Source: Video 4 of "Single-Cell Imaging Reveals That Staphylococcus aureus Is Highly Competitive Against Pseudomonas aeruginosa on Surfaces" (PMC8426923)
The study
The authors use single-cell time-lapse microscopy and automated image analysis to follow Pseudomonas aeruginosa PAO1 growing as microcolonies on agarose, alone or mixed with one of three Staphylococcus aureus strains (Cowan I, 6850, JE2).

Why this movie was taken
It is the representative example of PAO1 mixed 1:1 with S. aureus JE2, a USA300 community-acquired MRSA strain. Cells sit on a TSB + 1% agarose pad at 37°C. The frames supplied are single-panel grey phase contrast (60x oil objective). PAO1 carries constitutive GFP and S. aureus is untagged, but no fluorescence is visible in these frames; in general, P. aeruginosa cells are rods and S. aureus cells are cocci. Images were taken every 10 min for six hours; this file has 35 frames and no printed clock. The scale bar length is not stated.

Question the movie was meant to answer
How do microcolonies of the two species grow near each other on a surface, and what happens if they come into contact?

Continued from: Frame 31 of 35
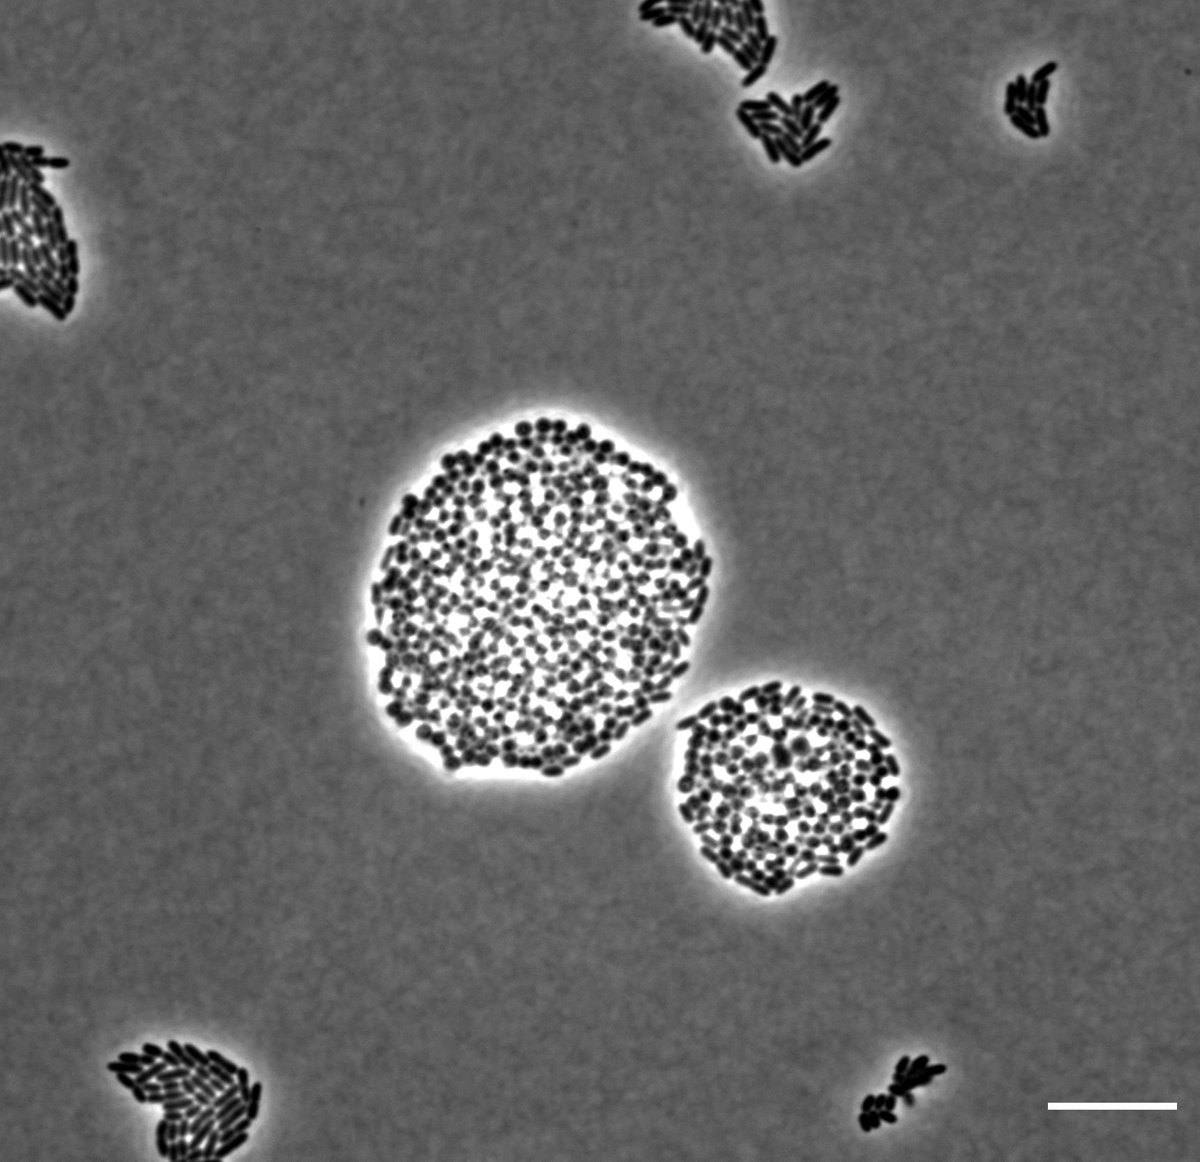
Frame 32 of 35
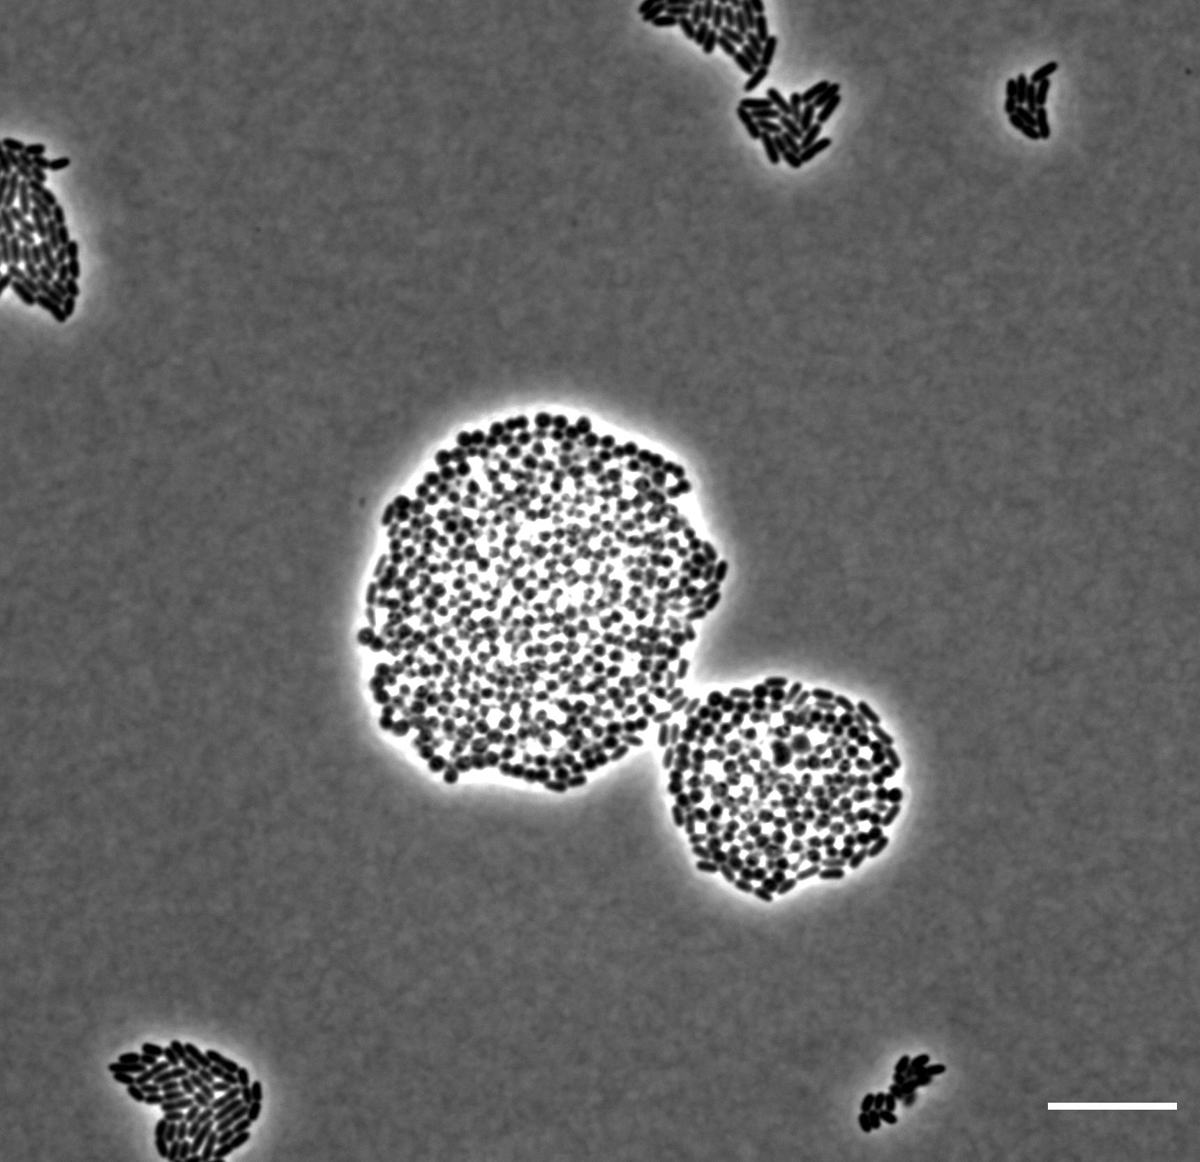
The two mixed colonies have now met, with P. aeruginosa forming most of the contact. Staphylococcal growth carried their facing margins together: the larger colony enlarged by up to a tenth, and the smaller one also widened toward it. Within this one interval, the gap closed and a narrow neck of rods formed. A rod that had pointed out from the smaller colony is no longer distinct there; instead, two short rods span the neck and others lie parallel along the smaller colony's face. The outlines curve smoothly into the neck, so the two liquid films have probably fused and pulled nearby rods inward. Twitching could contribute, but no rod had clearly crossed the gap beforehand.

Above the neck, rods and cocci protrude together, leaving a recess between bulge and contact, so film tension has not yet rounded the joined colonies. The rods in the neck look paler, probably from changed height or halo, and the adjoining cocci stay intact. Distant P. aeruginosa barely changed.

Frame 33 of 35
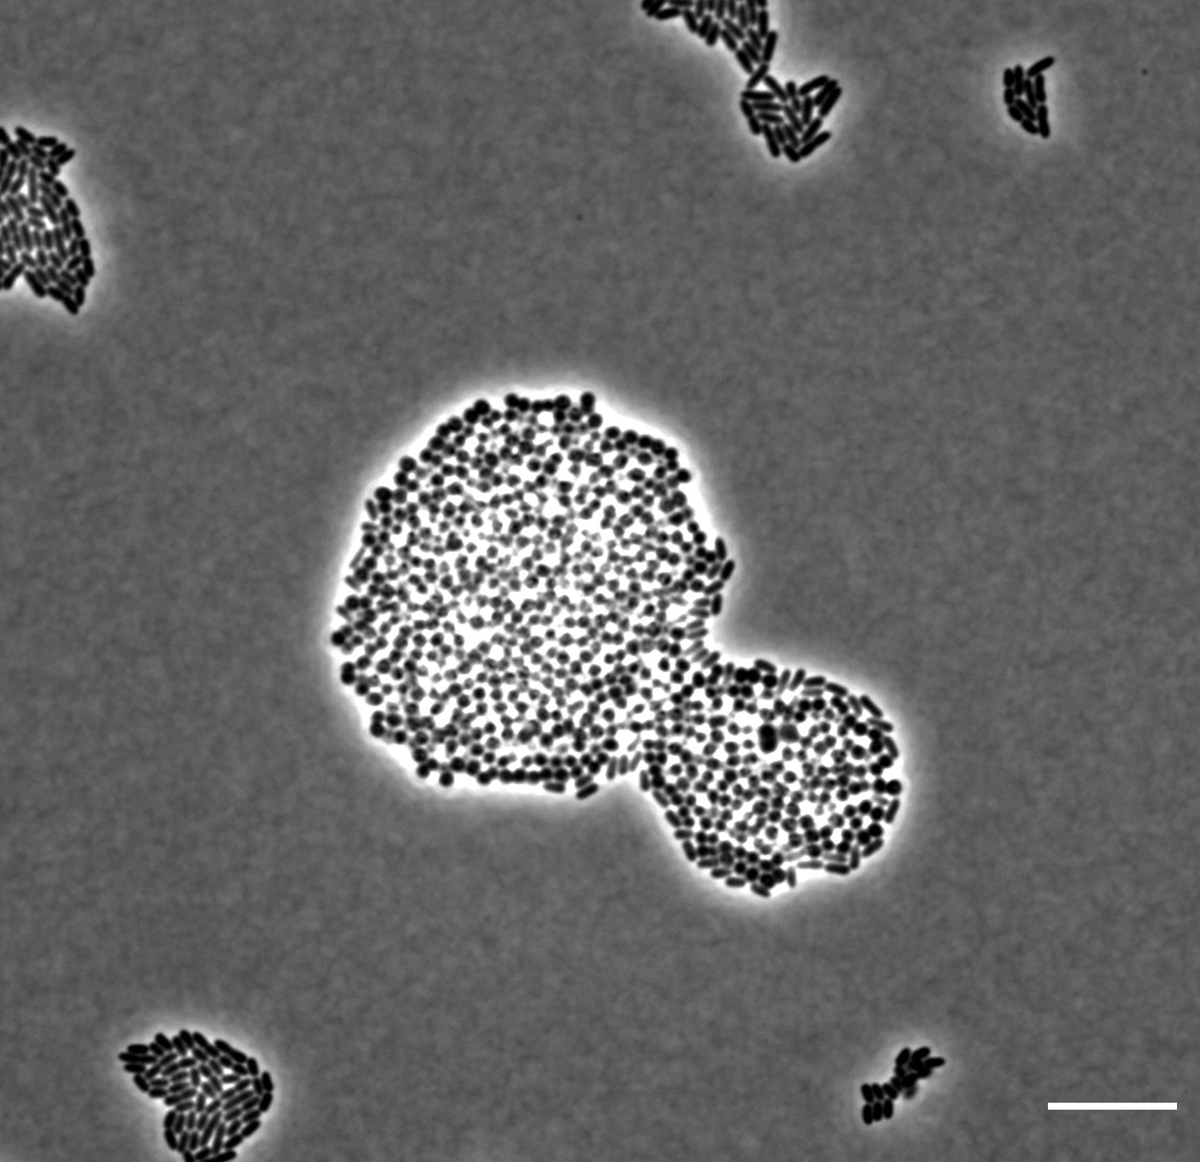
The two mixed colonies are coalescing into one. Within ten minutes the narrow neck of rods widened nearly threefold, and the recess above it became shallower, so the film tension I found had not yet rounded the join now appears to be doing so. Fused liquid films probably pulled the margins together, while dividing S. aureus pushed from both sides. The smaller colony's persistent pair of dark cocci moved by about one rod length toward the join, and its far margin drew back slightly, which fits the colony being drawn inward.

The seam is no longer lined by a continuous row of P. aeruginosa. Cocci from the two colonies now lie close across much of it, while rods gather at its two ends, several turned across the edge. Some were probably swept outward, though pale rods may remain hidden inside. The larger colony's far margin advances about twice as far as in earlier intervals, perhaps because fusion also pushes it away from the join, and cocci at the join look intact.

Far from S. aureus, a single rod now bridges two neighbouring P. aeruginosa groups, though distant rods otherwise add little area.

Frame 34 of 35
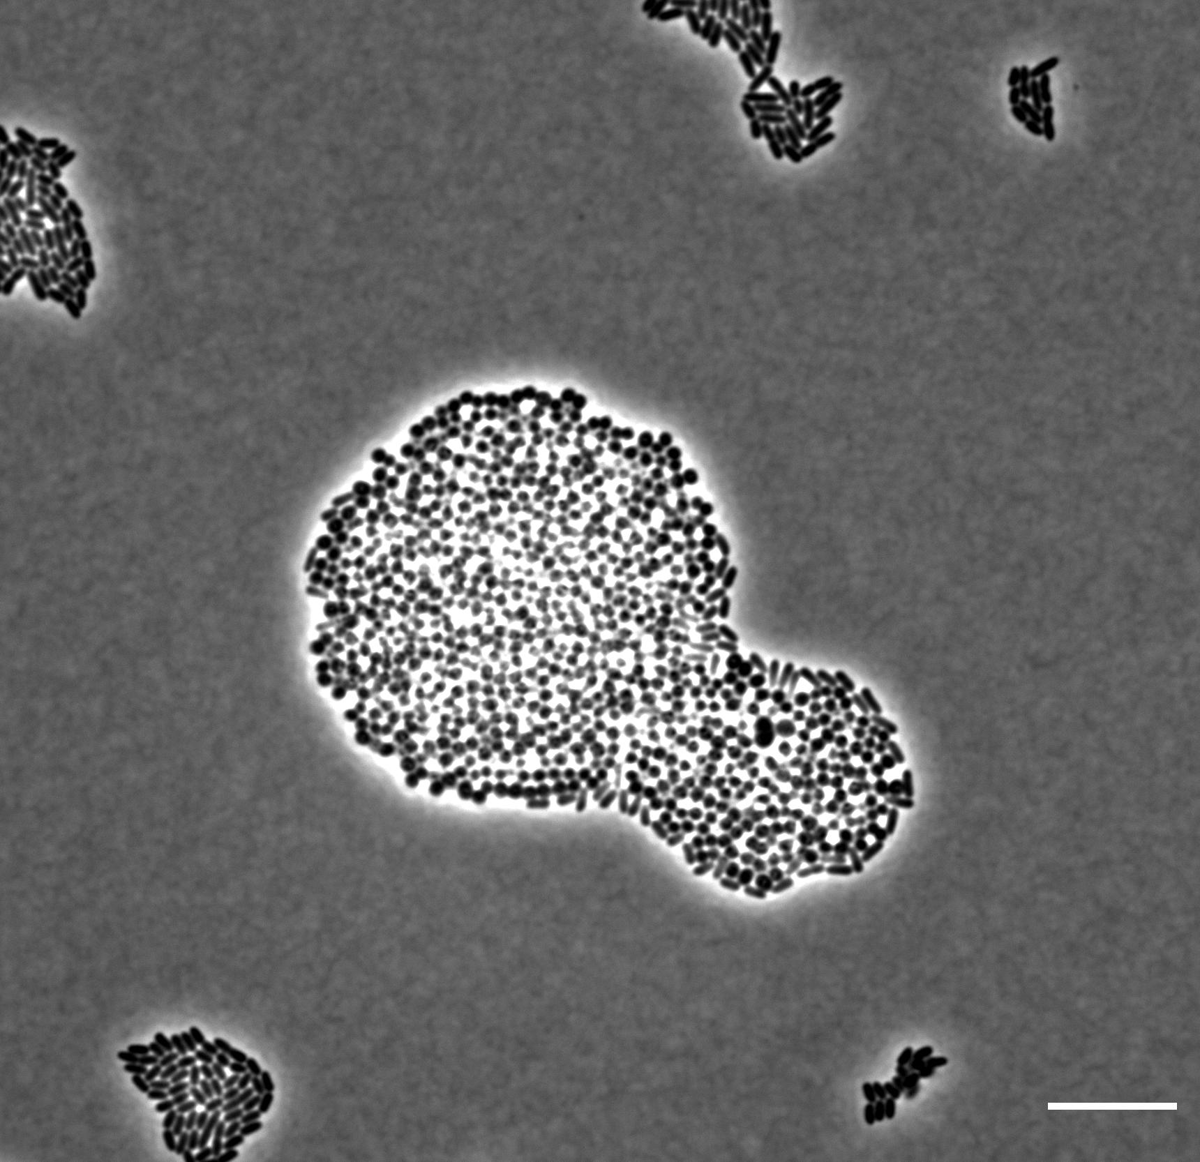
The two mixed colonies are still fusing, but more slowly than at first contact. Their join widens by a little over a third, compared with nearly threefold in the previous interval, as expected if film tension pulls hardest where the neck is narrow and sharply curved. The smaller colony's outer margin has not retracted further, and its dark pair of cocci barely shifts, so growth of *S. aureus* probably now contributes much of the widening. The larger colony spreads by about 15%, mainly on its free sides. Its cocci are no more widely spaced than before, so division rather than flattening probably supplies this.

Across the middle of the join, cocci are so continuous that the former boundary is hard to trace. *P. aeruginosa* persists mainly at its two ends: at the lower end, several rods stand side by side across the edge, and one pale rod points inward among cocci. They were probably reoriented by converging cocci and the curved film, though twitching remains possible. Cocci beside these rods stay intact, and distant rods add little area, so neither spreading lysis nor contact-specific slowing appears.

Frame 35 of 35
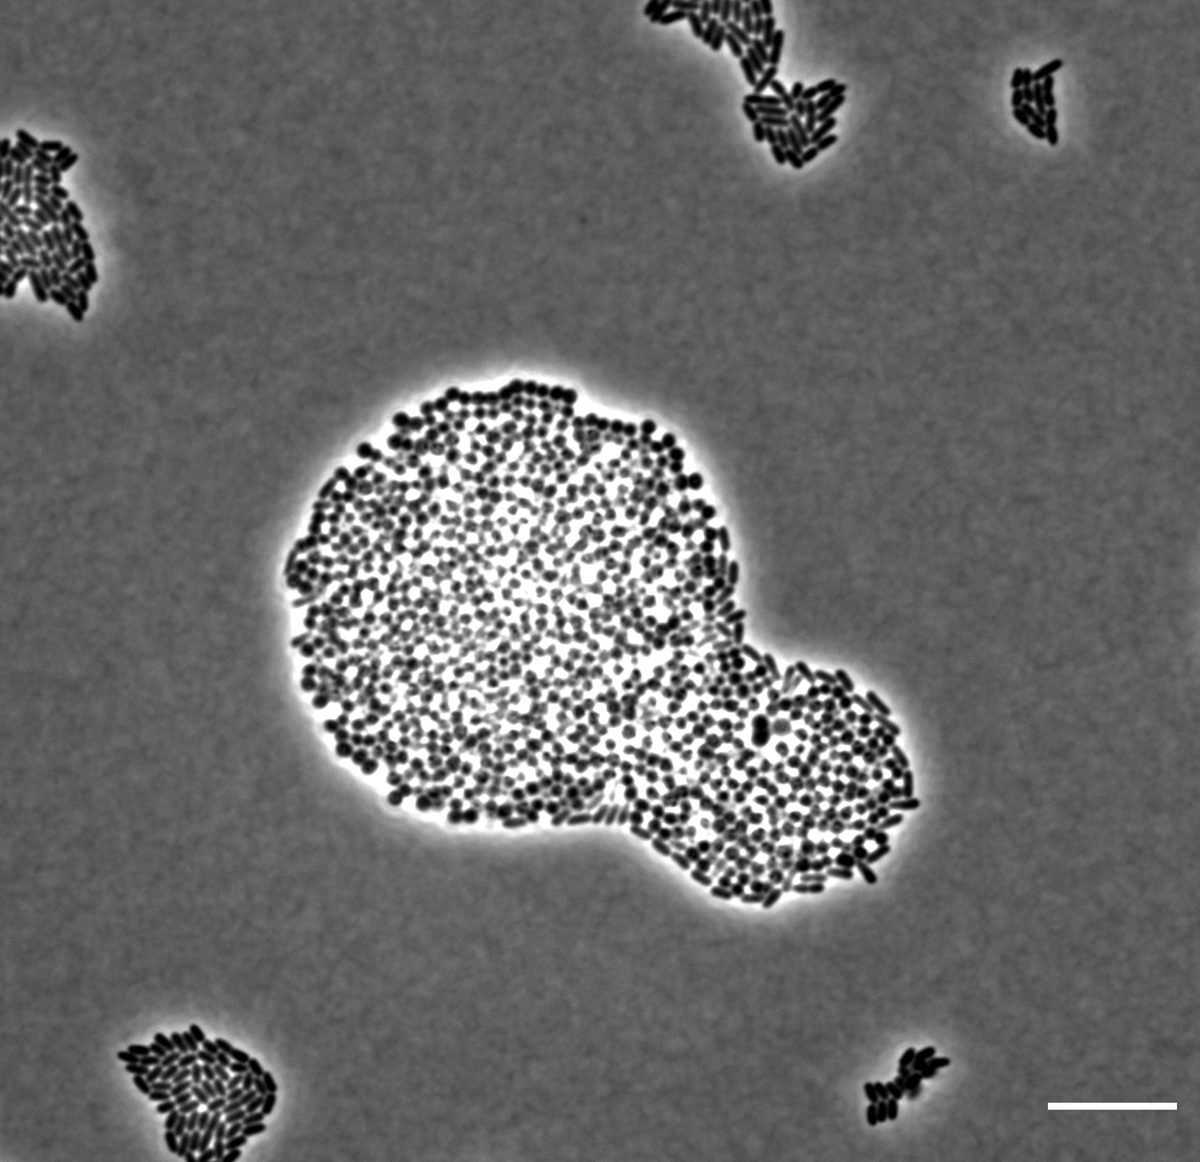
*S. aureus* growth now dominates the fused colony, while the film-driven phase of coalescence fades. The join widens by only about a tenth, close to the larger colony's own expansion, which is a little over a tenth in area and mainly on its free left and lower sides. The smaller colony barely spreads, although its dark cocci shift slightly toward the join. Uneven division also leaves a sharper step in the upper margin, so film tension does not smooth every edge.

At the lower end of the join, *P. aeruginosa* rods pack into a tighter, similarly slanted row, probably squeezed and sheared by cocci advancing beside them. Two rods tip outward from the smaller colony, but none clearly leaves.

Distant rods hardly grow. Cocci remain intact, so the movie ends without visible widespread killing: contact reshapes and mixes the colonies instead. Without JE2 alone for comparison, mild slowing by secreted inhibitors remains possible, as do stronger effects at later, denser stages.

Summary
*P. aeruginosa* lengthens, divides and buckles into flat groups, while *S. aureus* divides in successive planes and its cocci stay clustered. At 10 min per frame, both species mostly showed lag for the first 20 min (frames 1–3), then left it unevenly by 70 min (frame 8). By 2 h (frame 13), a dividing rod had swung against one staphylococcal clump. By 2 h 50 min (frame 18), its descendants nearly ringed it and the two upper clumps had merged around other rods. Between 3 h and 3 h 20 min (frames 19–21), growth fell abruptly: small groups of rods far from cocci went from doubling in area about every 40 min to about every 3.4 h. *S. aureus* slowed too, but resumed by about 3 h 40 min (frame 23), with cell number in the larger mixed colony doubling roughly every 70 min. That colony grew about 3-fold in area from 4 h (frame 25) to the end, against less than 1.5-fold for distant rods. The staphylococci filled the interior and broke up the rod ring. The mixed colonies touched at 5 h 10 min (frame 32) and largely fused by 5 h 40 min (frame 35). Division probably supplied the outward push, and surface tension in a shared liquid film probably held the cells together.

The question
This movie answers the question partly. Near each other, both species grow. On contact, *P. aeruginosa* aligns along the edge of *S. aureus*, and the two expand as one spatially sorted colony (frames 13–25). *S. aureus* then outgrows the rods, and the colonies fuse with cocci continuous across the join (frames 32–35). Contacted cocci keep multiplying, with no widespread lysis and no visible mass departure of rods. In other co-cultures, *P. aeruginosa* with type IV pili invades and disrupts *S. aureus* colonies, whereas mutants without pili grow around them (PMC11389416); the marginal rods here resemble the second pattern, though the time and conditions differ. The slowing of *P. aeruginosa* needs no *S. aureus*, because the companion movie of *P. aeruginosa* alone shows a similar abrupt slowdown at about 3.5 h. The movie cannot show whether *P. aeruginosa* mildly slows *S. aureus*, because JE2 alone is absent. Ten-minute sampling cannot separate twitching from capillary pull, and one field over less than six hours says little about variation or later antagonism.

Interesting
After the slowdown, *P. aeruginosa* divides faster than it grows: one distant group went from about 5 rods to about 15 with only about 1.6-fold more area (frames 22–35). Rods also end shorter in the movie of *P. aeruginosa* alone. This could be reductive division under oxygen or nutrient limitation, while *S. aureus* ferments. I am confident of the shortening and unsure of the cause. Measuring single-cell lengths with varied oxygen, and with fermentation-defective *S. aureus*, would test it.

The mixed colonies coalesce somewhat like droplets: the neck widens nearly threefold in ten minutes, then by about 40% and 10% (frames 32–35). Yet the fused colony also lengthens overall, so growth contributes throughout. A wetting film probably drives the first step; I am moderately confident. Imaging every few seconds, drier pads and a *pilA* mutant lacking type IV pili would separate film tension from twitching.

One rod beside the upper cocci did not grow for nearly three hours, while every other founder rod that could be followed did, yet it moved to their edge by frame 20. It could be dormant or damaged, and carried passively; whether it later resumed division is unclear. I am confident of the stall and unsure of its cause. Tracking its GFP with a membrane-potential or viability dye, across many founders, would test this.

